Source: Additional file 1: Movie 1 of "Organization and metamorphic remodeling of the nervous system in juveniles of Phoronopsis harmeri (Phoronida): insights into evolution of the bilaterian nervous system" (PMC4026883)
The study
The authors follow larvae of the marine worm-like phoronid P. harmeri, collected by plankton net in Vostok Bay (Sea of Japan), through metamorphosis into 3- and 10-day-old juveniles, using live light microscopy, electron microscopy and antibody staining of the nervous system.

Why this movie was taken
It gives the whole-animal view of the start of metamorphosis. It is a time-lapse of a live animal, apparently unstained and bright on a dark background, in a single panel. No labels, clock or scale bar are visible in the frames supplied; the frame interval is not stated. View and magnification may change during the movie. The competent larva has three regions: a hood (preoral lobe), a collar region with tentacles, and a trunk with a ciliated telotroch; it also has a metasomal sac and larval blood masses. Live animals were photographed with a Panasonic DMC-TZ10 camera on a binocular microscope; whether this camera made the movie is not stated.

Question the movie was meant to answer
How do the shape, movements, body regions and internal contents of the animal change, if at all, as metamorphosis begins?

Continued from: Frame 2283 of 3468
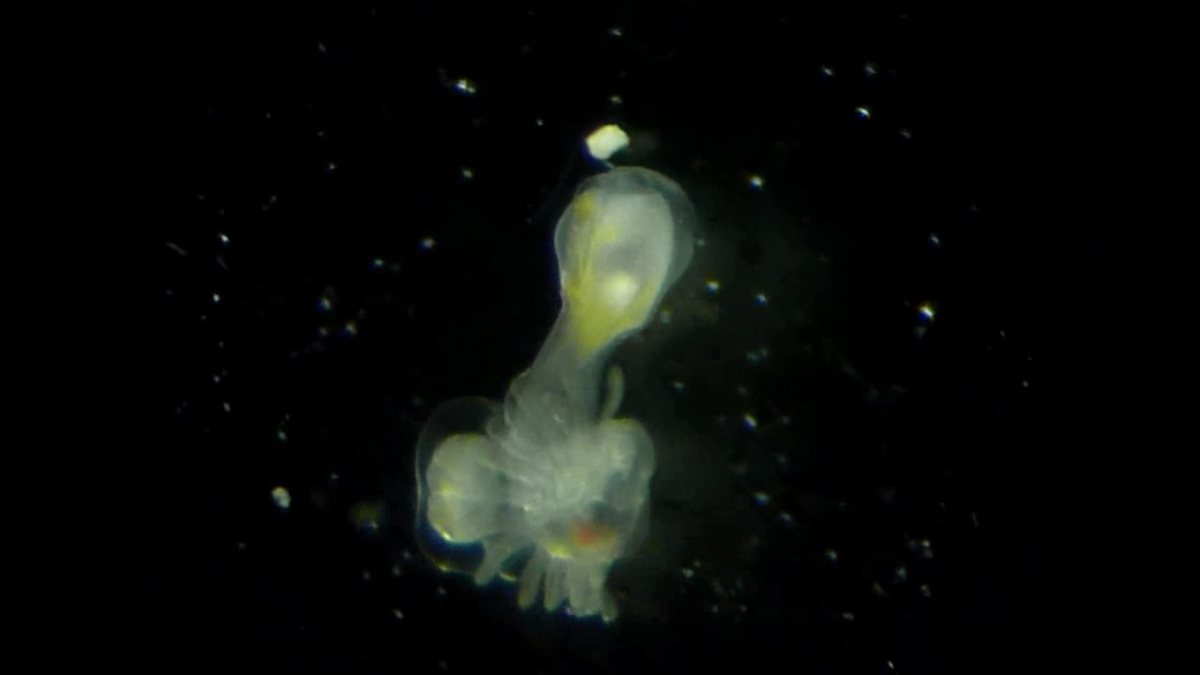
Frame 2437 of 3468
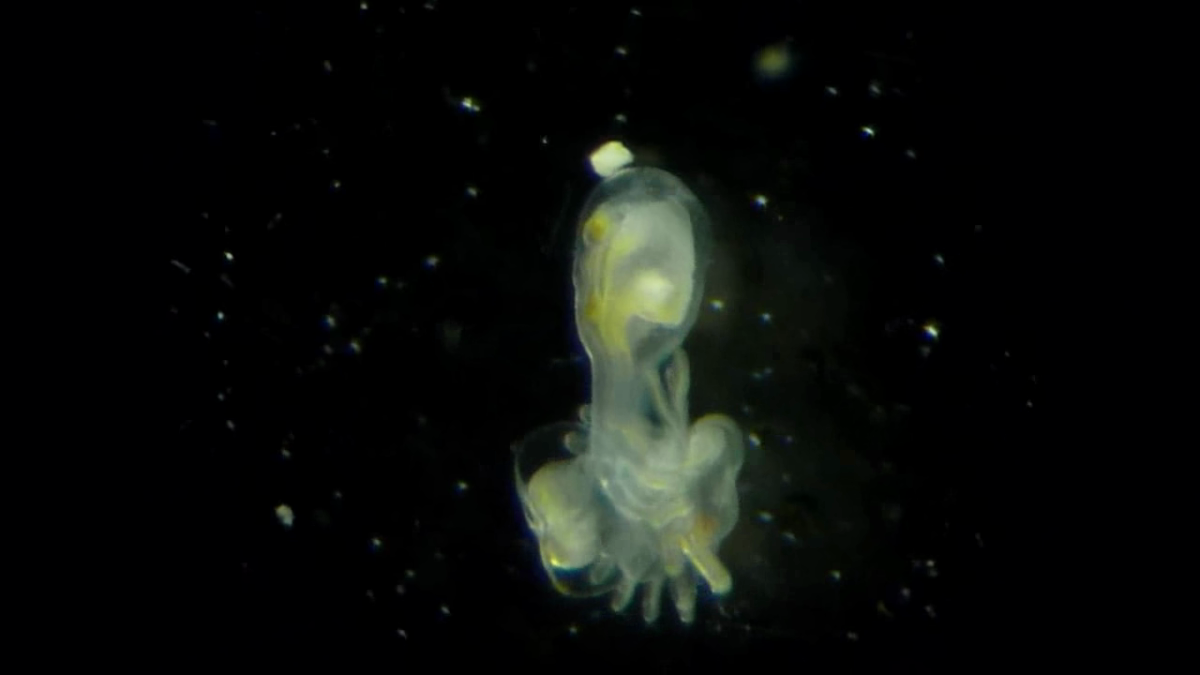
The juvenile trunk redistributes its fluid rather than growing. Its tip briefly puckers and then rounds out as a clear dome, and the narrow neck opens into a wider, nearly straight tube with little change in overall length. Relaxation of circular muscle in the neck, while coelomic fluid moves toward the collar, would do this and fits the reversible hydrostatic shape changes seen before.

The wider neck lets the gut be read better: the pigmented strand, on the side of the hind tissue, tapers into it, while the paler mass, on the side of the hood, ends in a rounded edge above clear fluid. The strand is probably midgut leading toward the anus and the mass stomach, joined to the mouth by a stretched, transparent esophagus. No bend joining them is resolved, so the gut's U is inferred from this layout rather than traced.

The collar swings and turns on the trunk, and several tentacles now lie along the neck, apparently outside it. The blood mass looks compact again early on, weakening any redistribution reading of its earlier breadth; its later dimming probably reflects the turn and an overlying tentacle. The band of retracted telotroch looks narrower and its clear covering wrinkles, but it remains attached.

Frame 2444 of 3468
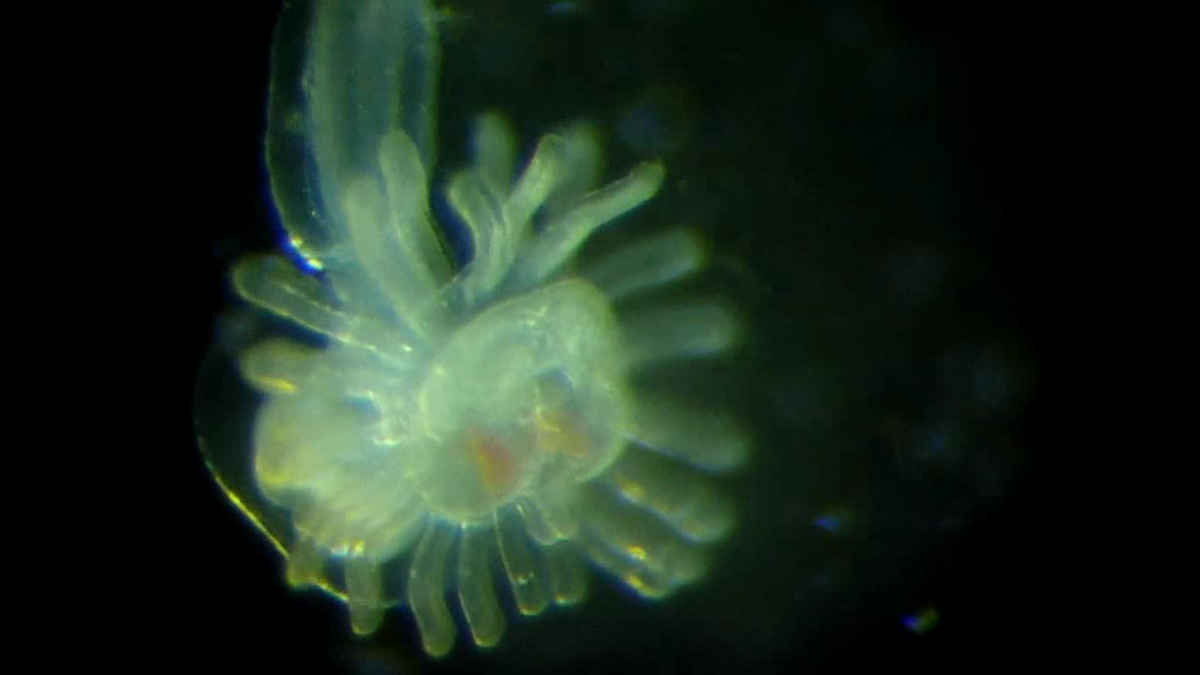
The animal's collar has come into close view through a change of magnification, perhaps with a cut, so these few frames show no metamorphic step of their own. They do show that the tentacles are retained: more than a dozen separate, blunt fingers radiate around a rounded central lobe, some with bright pigment near their tips. In this species the larval tentacles become the juvenile tentacles directly, after losing their old ciliated band (PMC3658900), and this radial spread would suit that, although the viewing angle may exaggerate it.

Two distinct reddish patches sit in or beneath the central lobe, which is probably collar with hood folded over it. This strengthens the case for separate blood masses in the collar cavity and shows that the blood is still largely localised there.

Clear fluid separates the juvenile trunk's wall from pale lengthwise strands, as expected of gut within a coelom, but its loop lies out of view. The retracted hind tissue shows fine parallel striations, perhaps gathered ciliated tissue of the telotroch, and remains attached inside its clear covering.

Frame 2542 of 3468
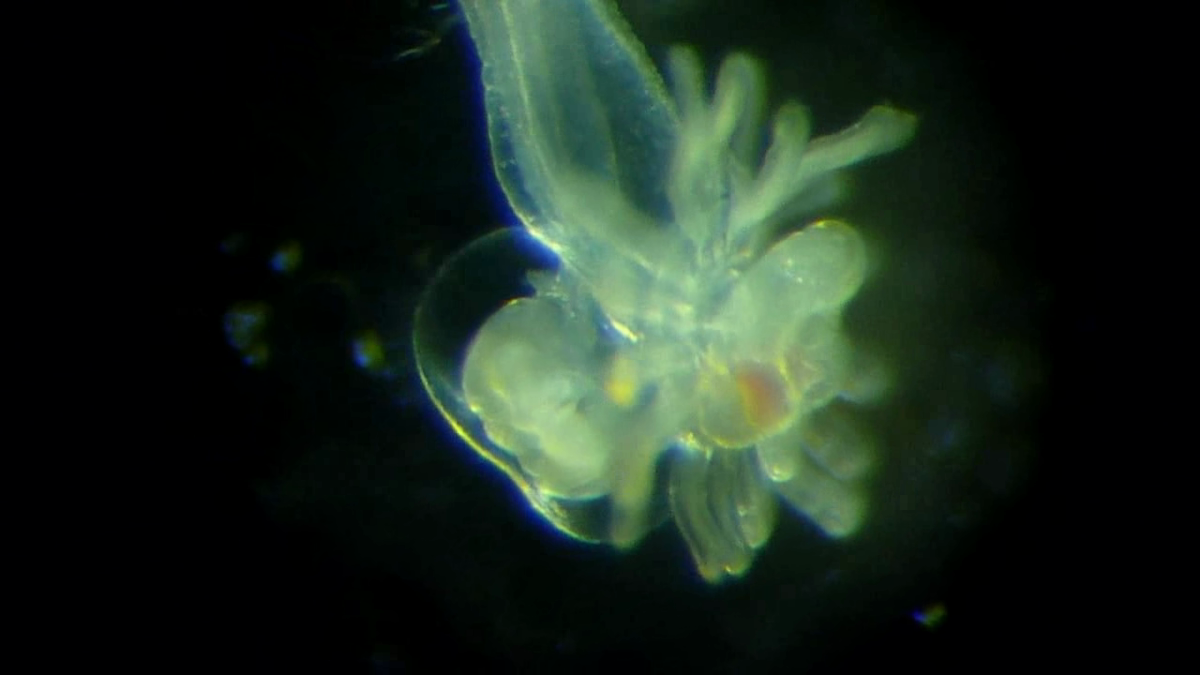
The animal turns partly about its long axis, mostly in the first half of the interval, and its three parts now separate in profile. The collar carries tentacles and a rounded lobe, probably hood; the juvenile trunk leaves its base; and a compact pale mass sits beside them in a clear, fluid-filled dome. This is the layout expected once the metasomal sac has everted: the new trunk emerges between the collar and the shrunken larval hind end.

In this species the hind part of the larval trunk becomes a large bulge surrounding the telotroch (PMC4618516), so the dome is most likely ballooned larval trunk wall. The mass, with its scalloped inner margin, is then the telotroch gathered inside by contraction. The striations I attributed to this tissue disappear with the turn, so they were probably overlying tentacles.

The trunk flares above its narrow base, with pale strands still surrounded by fluid, probably from local muscle relaxation. Tentacles remain; one blood mass stays compact while the other turns away.

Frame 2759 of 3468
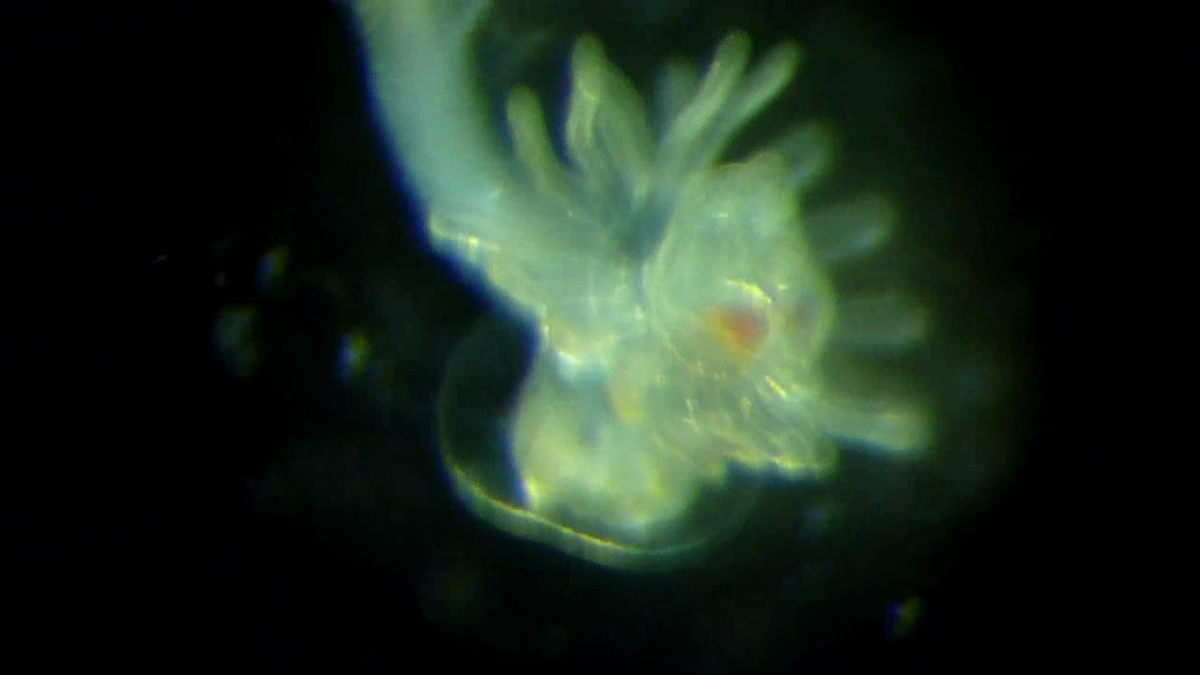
The animal holds still for the first half of the interval, then rolls quickly and bends at the junction of its three parts. Muscles at that junction probably do this, since the collar and tentacles swing against the juvenile trunk.

In mid-roll the compact mass is seen as a barrel with clear fluid on both sides, joined to the thin dome along its wrinkled outer edge. That attachment is expected if the telotroch has been pulled inside the hind trunk wall and the opening gathered shut over it, though no ciliary ring is resolved.

The trunk shows fine lengthwise lines and tiny serrations along its edge, perhaps longitudinal muscle and the wall folds it makes, then looks narrower and cloudier, with the blunt end of a tentacle lying across its base. Circular contraction may be pushing fluid toward its unseen tip, but the turn and softer focus also contribute.

The tentacles end splayed around the hood-like lobe, all apparently retained. The main blood mass stays compact, with a faint second patch beside it, so no redistribution is evident.

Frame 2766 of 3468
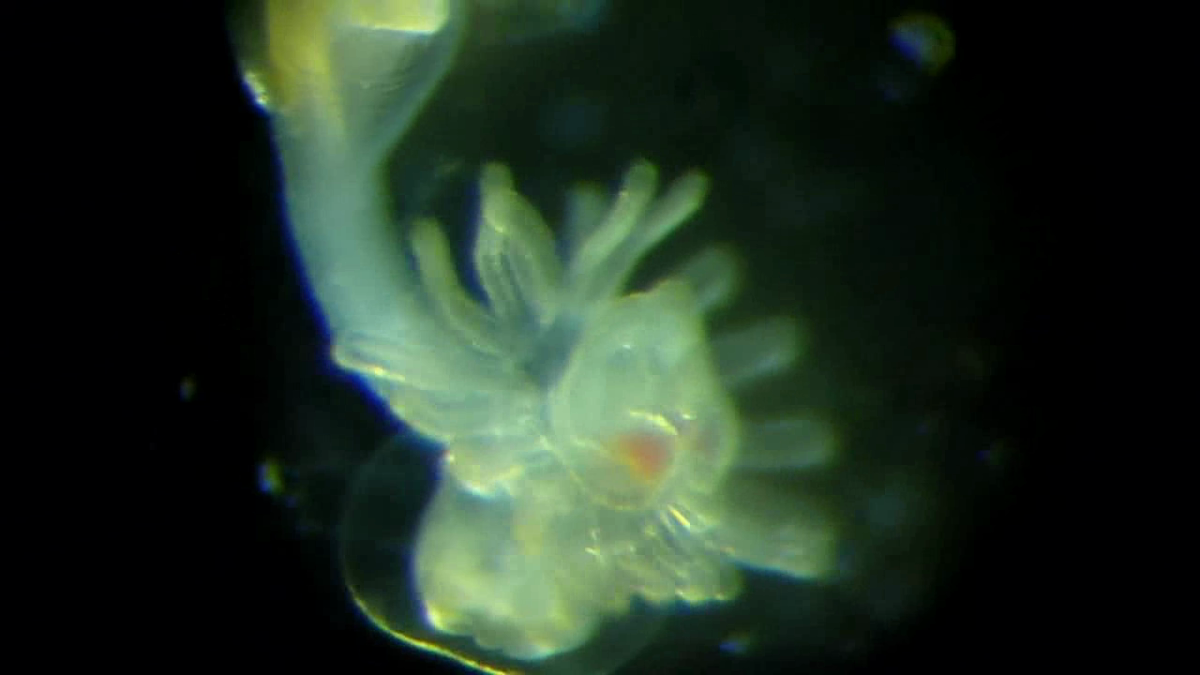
The animal holds its posture. It shifts together with the nearby particles, so the view has moved and these few frames probably record no metamorphic step. The move does bring more of the juvenile trunk into sight. Beyond its narrow, cloudy neck, the trunk widens into a clear, fluid-filled chamber. Pigmented gut tapers toward the neck along one wall, and a paler mass ends in a sharp edge beside it. This supports my suggestion that circular muscle in the neck holds fluid and gut toward the tip. The side-by-side strands still fit two limbs of a gut loop, but their connection remains out of view.

The tentacles stay splayed around the hood-like lobe. The main blood mass remains compact beneath or beside that lobe with the fainter patch next to it, and the retracted telotroch stays attached in its clear dome.

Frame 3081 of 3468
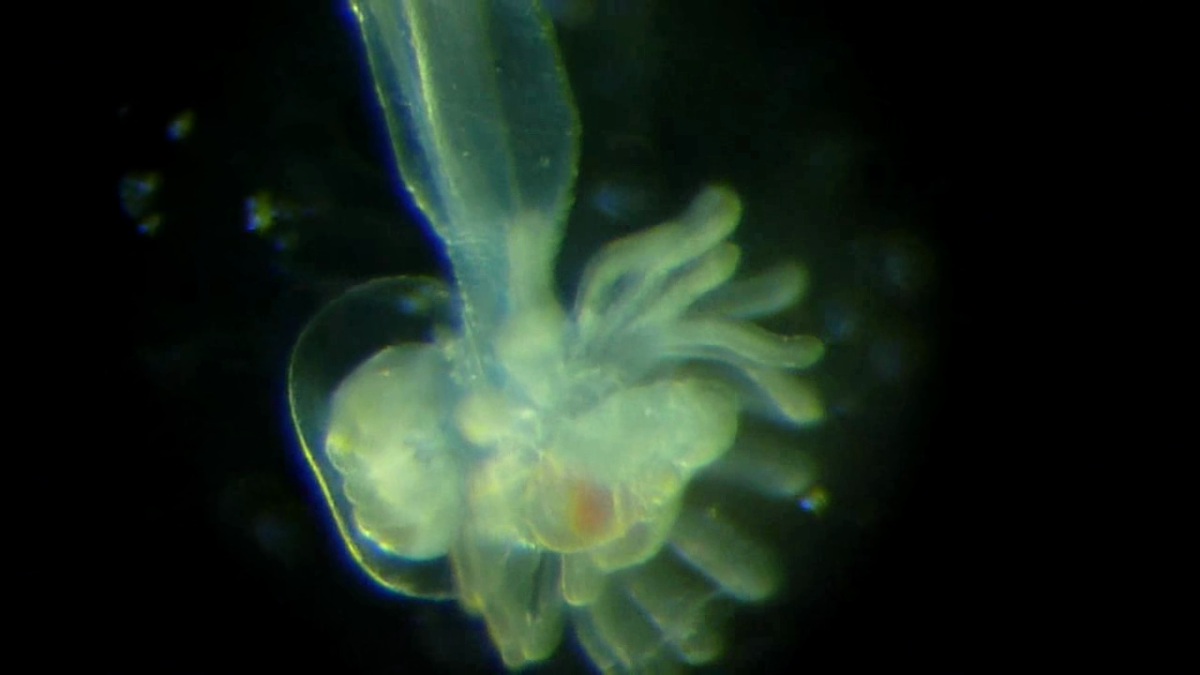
The juvenile trunk relaxes its narrow, cloudy neck into a broad, clear tube early in the interval, as the animal turns. It later tapers again toward the collar, so circular muscle is probably still shifting coelomic fluid back and forth. Fine lengthwise strands run through the fluid. The pigmented gut drops out of sight when the view shifts soon after the neck opens. It had been visible only at the edge of the field, so I cannot say whether gut moved, and with the tip hidden growth cannot be claimed.

The thin dome around the retracted telotroch briefly dents and folds late on, then rounds out again. This flexible, fluid-filled behaviour is what ballooned larval trunk wall should show.

The turn separates a rounded, finger-like lobe, probably hood, from a neighbouring swelling that holds the main blood mass. The blood stays compact in that swelling, probably the collar, and the tentacles bend and regroup without visible loss.

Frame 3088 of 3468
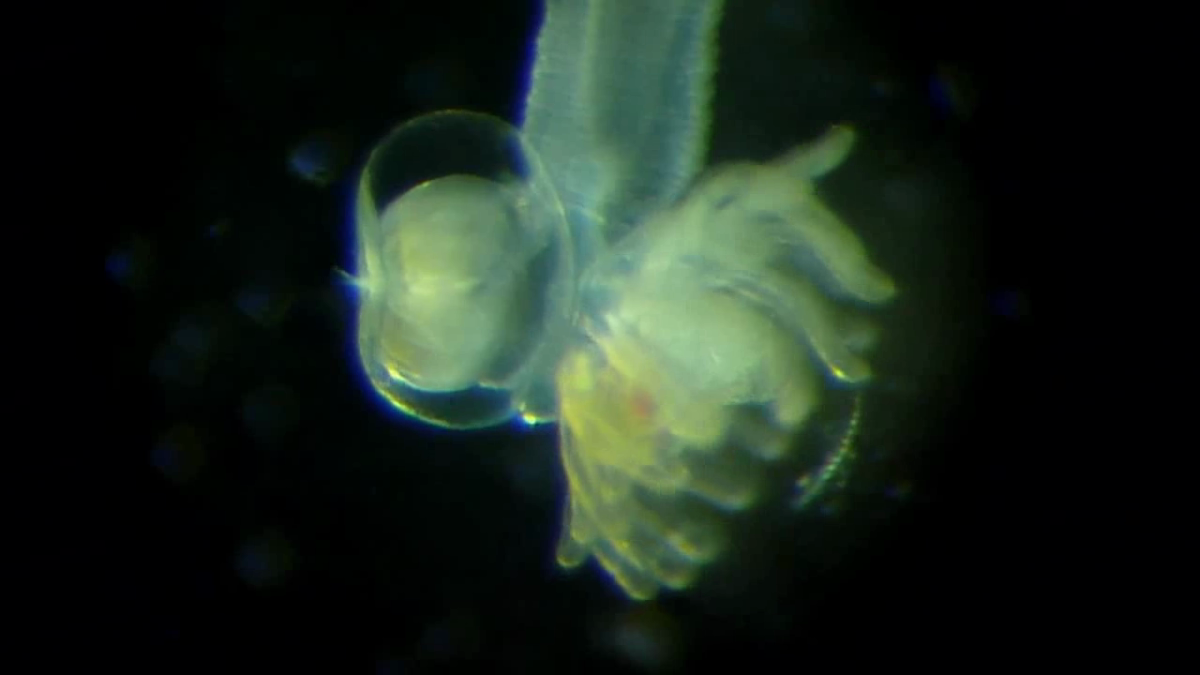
The animal's pose changes between one frame and the next, so this is probably a cut with unknown elapsed time. I cannot treat the rearrangement as a movement or rate.

The new angle best clarifies the hind tissue. It now looks like a rounded, grooved barrel in clear fluid, meeting the dome wall at a flattened outer face where a fine wisp of hair-like strands projects. A pale midline streak runs through the tissue toward that point. This suits a telotroch pulled inside the hind trunk wall, with long cilia still poking out where the opening is gathered shut; in this species a telotroch constrictor is reported to keep it inside (PMC3658900). The streak could be the telotroch's infolded centre or hindgut reaching the anus, and a continuous ciliary ring is still not resolved.

The juvenile trunk has finely serrated edges, probably tiny ring-like wrinkles made as longitudinal muscle shortens it, with a pale strand inside.

Tentacles are bunched on both sides of the hood-like lobe, and none is clearly lost. The blood mass looks smaller and fainter, but overlying pigmented tentacles could hide it, so redistribution remains unproven.

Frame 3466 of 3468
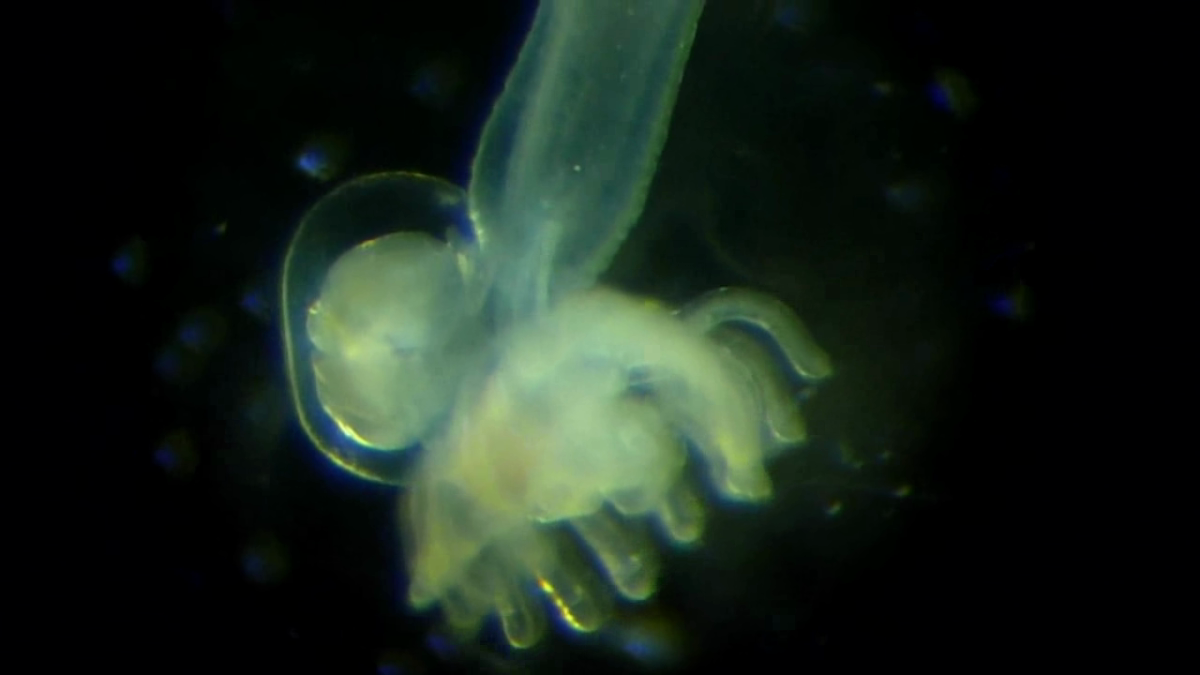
The animal rocks repeatedly at the junction of its three parts, while the juvenile trunk narrows and widens again. Its outline briefly becomes lumpy mid-interval, as expected of local rings of circular contraction working, with longitudinal muscle, against trapped coelomic fluid. When the trunk is broad, a pale inner tube tapers through its neck toward the junction, probably the stretched esophagus or midgut. Pigmented gut slips into view once at the far end, but the limbs of a U still cannot be traced to mouth and anus.

The hind tissue keeps its size and its central cleft. The ciliary wisp stays visible through the early part of the interval; after the turn a clear gap separates the notched outer margin from the dome and the wisp is gone from view. The point of attachment may simply have turned away.

The blood patch reappears clearly midway before blurring, so the fading noted earlier was probably concealment or defocus. The tentacles finish splayed, with clear interiors, probably their coelomic canals. By the end, the movie supports rapid eversion of a muscular trunk with gut drawn into it and the telotroch held inside the larval remnant. It shows no loss of hood, tentacles or hind tissue and no clear blood redistribution. In this species the hood is reported to be swallowed about 10 minutes after onset (PMC4618516), so this animal has probably not reached that step.

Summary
A competent phoronid larva carries its future trunk as an inturned metasomal sac. In this species, contraction of larval muscles is reported to evert it in about 3 to 5 minutes, drawing the gut into a U (PMC3658900, PMC4618516). Real time is unknown here, and there are probable cuts near frames 2444 and 3088.

At frame 1 the larva had a flared telotroch, extended trunk, tentacles and hood. By about frame 200 it had folded tightly and the telotroch had rolled up inside the hind wall. A pale lobe, most likely the everting sac, emerged between hood and telotroch at about frames 205–265, changed little in length to frame 981, then roughly doubled by frame 1415. Pigmented gut entered it, and a crumpled cap opened at its tip (about 1630–1740). From 1783 to 2437 the new trunk switched between column and bulb with little net lengthening, probably as its muscles worked against coelomic fluid. Close views (2444–3466) show it still flexing, with tentacles, presumed hood and enclosed telotroch attached.

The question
The movie answers much of it. Shape changes clearly: a straight larva (frame 1) folds (379) and becomes a three-part animal with collar, slender trunk and shrunken hind bulge (2283, 2759, 3466). Movements change from whole-body bending and turning to trunk shape changes and rocking at the junction. Contents also change: pigmented gut leaves the larval body for the new trunk (939–1849), its patch-bearing strand on the hind side and its stomach on the hood side, as a U requires. The bend itself is not traced, and the inner wall of the sac is seen turning out only indirectly, as folds and a cap at the tip. Tentacles show no clear loss, and the main blood mass stays largely compact, so later steps, such as swallowing of the hood and release of blood, are not shown.

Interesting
1. The new trunk forms a reversible bulb and neck (1783–2437), so its muscles and coelom may work almost as soon as it everts. This matches the flexible ampulla described for this species and thought to serve digging. I am confident of the shape changes, less so of the mechanism. Muscle relaxants, with phalloidin staining of fixed stages, would test it.

2. The telotroch is pulled in early (61–193) and stays inside a clear, fluid-filled dome that dents and rounds out, with a wisp probably of its cilia still projecting at frame 3088. Holding the larval swimming organ inside instead of shedding it would let the juvenile dismantle it internally. My confidence is fairly high for the enclosure and moderate for the wisp. Staining cilia for acetylated tubulin in animals fixed at this stage would test it.

3. A crumpled cap emerges on a stalk at the trunk's tip and opens into a smooth dome (about 1630–1740), just before the first bulb forms. It may be the last fold of the sac turning out, which would date the end of eversion. A muscular pucker of the tip, like the one near frame 2311, is the alternative, so my confidence is moderate. Marking the inner end of the sac before eversion, or sectioning animals fixed when the cap appears, would decide.

